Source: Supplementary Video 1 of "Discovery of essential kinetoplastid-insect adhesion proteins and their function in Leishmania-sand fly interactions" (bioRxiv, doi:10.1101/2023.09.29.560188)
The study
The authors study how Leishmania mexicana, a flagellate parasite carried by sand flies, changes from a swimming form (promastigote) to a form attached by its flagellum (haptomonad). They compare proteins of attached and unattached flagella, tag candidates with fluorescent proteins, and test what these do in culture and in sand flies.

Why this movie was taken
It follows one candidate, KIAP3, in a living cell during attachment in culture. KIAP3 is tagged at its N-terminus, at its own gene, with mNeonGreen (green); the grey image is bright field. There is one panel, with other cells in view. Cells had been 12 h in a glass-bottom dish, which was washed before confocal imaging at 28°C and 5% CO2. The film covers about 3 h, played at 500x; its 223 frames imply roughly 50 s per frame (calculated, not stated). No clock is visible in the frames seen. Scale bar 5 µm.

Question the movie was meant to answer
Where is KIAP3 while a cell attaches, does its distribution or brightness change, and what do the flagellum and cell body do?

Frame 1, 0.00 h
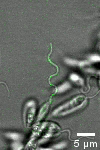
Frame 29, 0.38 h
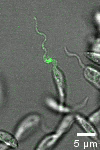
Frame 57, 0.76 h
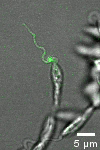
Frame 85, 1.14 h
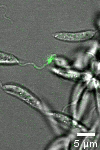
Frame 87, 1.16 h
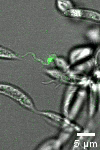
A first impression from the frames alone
The cell travels along its own flagellum through a fixed KIAP3 contact, at only about 8 nm/s. In the frames, the flagellum between body and focus falls from about 9 to 3.6 µm. The part beyond the focus rises from about 10 to 14.5 µm and the total barely changes. That is about 5.4 µm in roughly 680 s, or about 8 nm/s averaged. Sliding of the attachment region is already described in such cells (PMC10195081), but this pace is far slower than flagellar transport motors usually run. Inference: a motor working against strong adhesive drag, or a contact that repeatedly releases and rebinds, could drive it. The near-conserved total argues against loss from the tip at this stage.

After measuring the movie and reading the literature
Parasite slides along its flagellum through fixed contact
A settling Leishmania cell moves towards its anchored spot as its flagellum slips through that spot, slowing over about 15 minutes; the authors already describe this movement, but I found no speed for it.

What moves the cell is untested: there is no axoneme label, depth information or video-rate imaging here. What is seen is that in 3 of 3 cells whose contact began away from the flagellum base, one per movie, the flagellum passes a fixed contact and the body follows.

A promastigote stuck to glass by mid-flagellum must bring its body to the contact to become a haptomonad. In the main movie, from frame 4 to 18, the free end grew from 10.1 to 14.6 µm, the body-side segment fell from 9.2 to 3.9 µm, and the total stayed at 18-21 µm. The free end is nearly straight from frame 7, so its growth is not unbending. The focus stays within one or two pixels of one place. The match is imperfect: the total falls slightly over frames 4-19 (1.8±0.9 nm/s), and body-side values jump where other cells overlap.

In Video 2 a flagellar loop starts between body and focus, closes on the focus over frames 6-22, and is beyond it by frame 30. This is the only landmark, in 1 of 3 cells, and it is not clean: its neck approached by 5.8 µm while the free end gained 3.8. In Video 3 the body-side contour fell from about 18 to 11 µm, then stayed at 11-12 µm while a loop brought the body closer; its total scatters from about 18 to 23 µm. Video 4 begins with basal contact and cannot test this.

Eight nm/s is a fair average but not a characteristic pace. Distal gain was about 22 nm/s for frames 2-4, 5.5 for frames 8-19, then nil. Videos 2 and 3 gave roughly 10-25 nm/s, by segment and window, at an inferred 20 s per frame. At 50 s between frames, creep cannot be told from short slips. Tethered transport motors have the right direction, but Chlamydomonas gliding runs at 0.86 µm/s; beating or a releasing contact would also serve. KIAP3 signal at the focus rose about 60% during sliding and doubled later. That fits a tightening contact, but it is one cell and part of the rise follows the stop.

The main event is not new. The preprint says the adhesion point stays fixed while the flagellum moves freely and the body moves to it, perhaps needing a traction force, and shows this cell in Fig. 2d. The group's eLife paper describes sliding of the attachment region and loops. New here are only single-cell numbers: a rate, its slowing, and a near-conserved length in one cell.

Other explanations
Drivers, probabilities given that the flagellum passes the contact; none was tested:
1. Flagellar beating pulling a loosely held flagellum through a slipping contact. For: PMC11148470 describes the swimming beat as tip-to-base, which draws a Leishmania cell flagellum-first (general knowledge); the distal flagellum still changes shape. Against: it is nearly straight for frames 7-19, the main slide, and frames are too far apart to see beats. About 40%.
2. Intraflagellar-transport dynein tethered to the contact (as in Chlamydomonas gliding, PMC3679542). For: it pulls the body towards the tip, the direction seen. Against: reported gliding is 0.86 µm/s in biflagellate cells, about 100 times the mean here; sampling every 50 s cannot exclude brief bursts. About 30%.
3. Contact that repeatedly releases and rebinds, a ratchet: not separable from 1 or 2. About 25%.
Against passage itself:
4. Growth at the tip with loss at the base: needs about 20-30 µm/h, far above flagellar assembly rates (general knowledge); the Video 2 loop crossing (1 cell) also speaks against it. Under 5%.
5. Out-of-plane bending or tracing error: may distort proximal values, but hardly explains a straight distal segment lengthening by 2.5 µm after frame 8. About 5%.

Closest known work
Nearest: PMC10195081 (opened; eLife 2023): stage 3, the cell moves relative to a fixed point 'while the attachment region appeared to slide along the length of the flagellum'; loops in 7 of 10 cells; shortening in stage 4. Same behaviour. Left as new: only numbers from single cells (mean rate, slowing, near-conserved total in one cell) and the Video 2 loop crossing.
PMC11322530 (opened; journal version): same statement and movies, no rate found in the passages read.
PMC3679542 (opened): Chlamydomonas gliding by dynein-1b tethered to the surface; same geometry, about 100 times faster, different organism.
PMC11148470 (opened): in Leishmania, adhesion of flagella to a slide slows transport trains and increases stalling; does not measure cell movement.
PMC11520290 (opened): Crithidia attach near the flagellar pocket and then shorten the flagellum; a different route.
PMC13416946 (opened by keyword): KIAP4 at initial adhesion points; no sliding rate found.

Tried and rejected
Constant 8 nm/s as a characteristic pace: rejected, because it depends on the window and covers slowing and a stop. Bleaching or saturation as cause of the focus change: signal rises, few saturated pixels. Repeated or spliced frames: none found. Stage tracking: no static neighbour in this movie can test it; in Video 4 neither the focus nor an attached neighbour drifts, within several pixels of scatter. Video 3: proximal contour falls from 17-18 to about 11 µm over frames 19-30, then stays at 11-12 µm while a loop forms and brings the body closer, so body approach alone is not proof of sliding. Automatic peak tracking in Video 3 jumped to other objects in some frames, so lengths in Videos 2 and 3 were traced by hand. First tracing script failed on a software argument and was rerun.

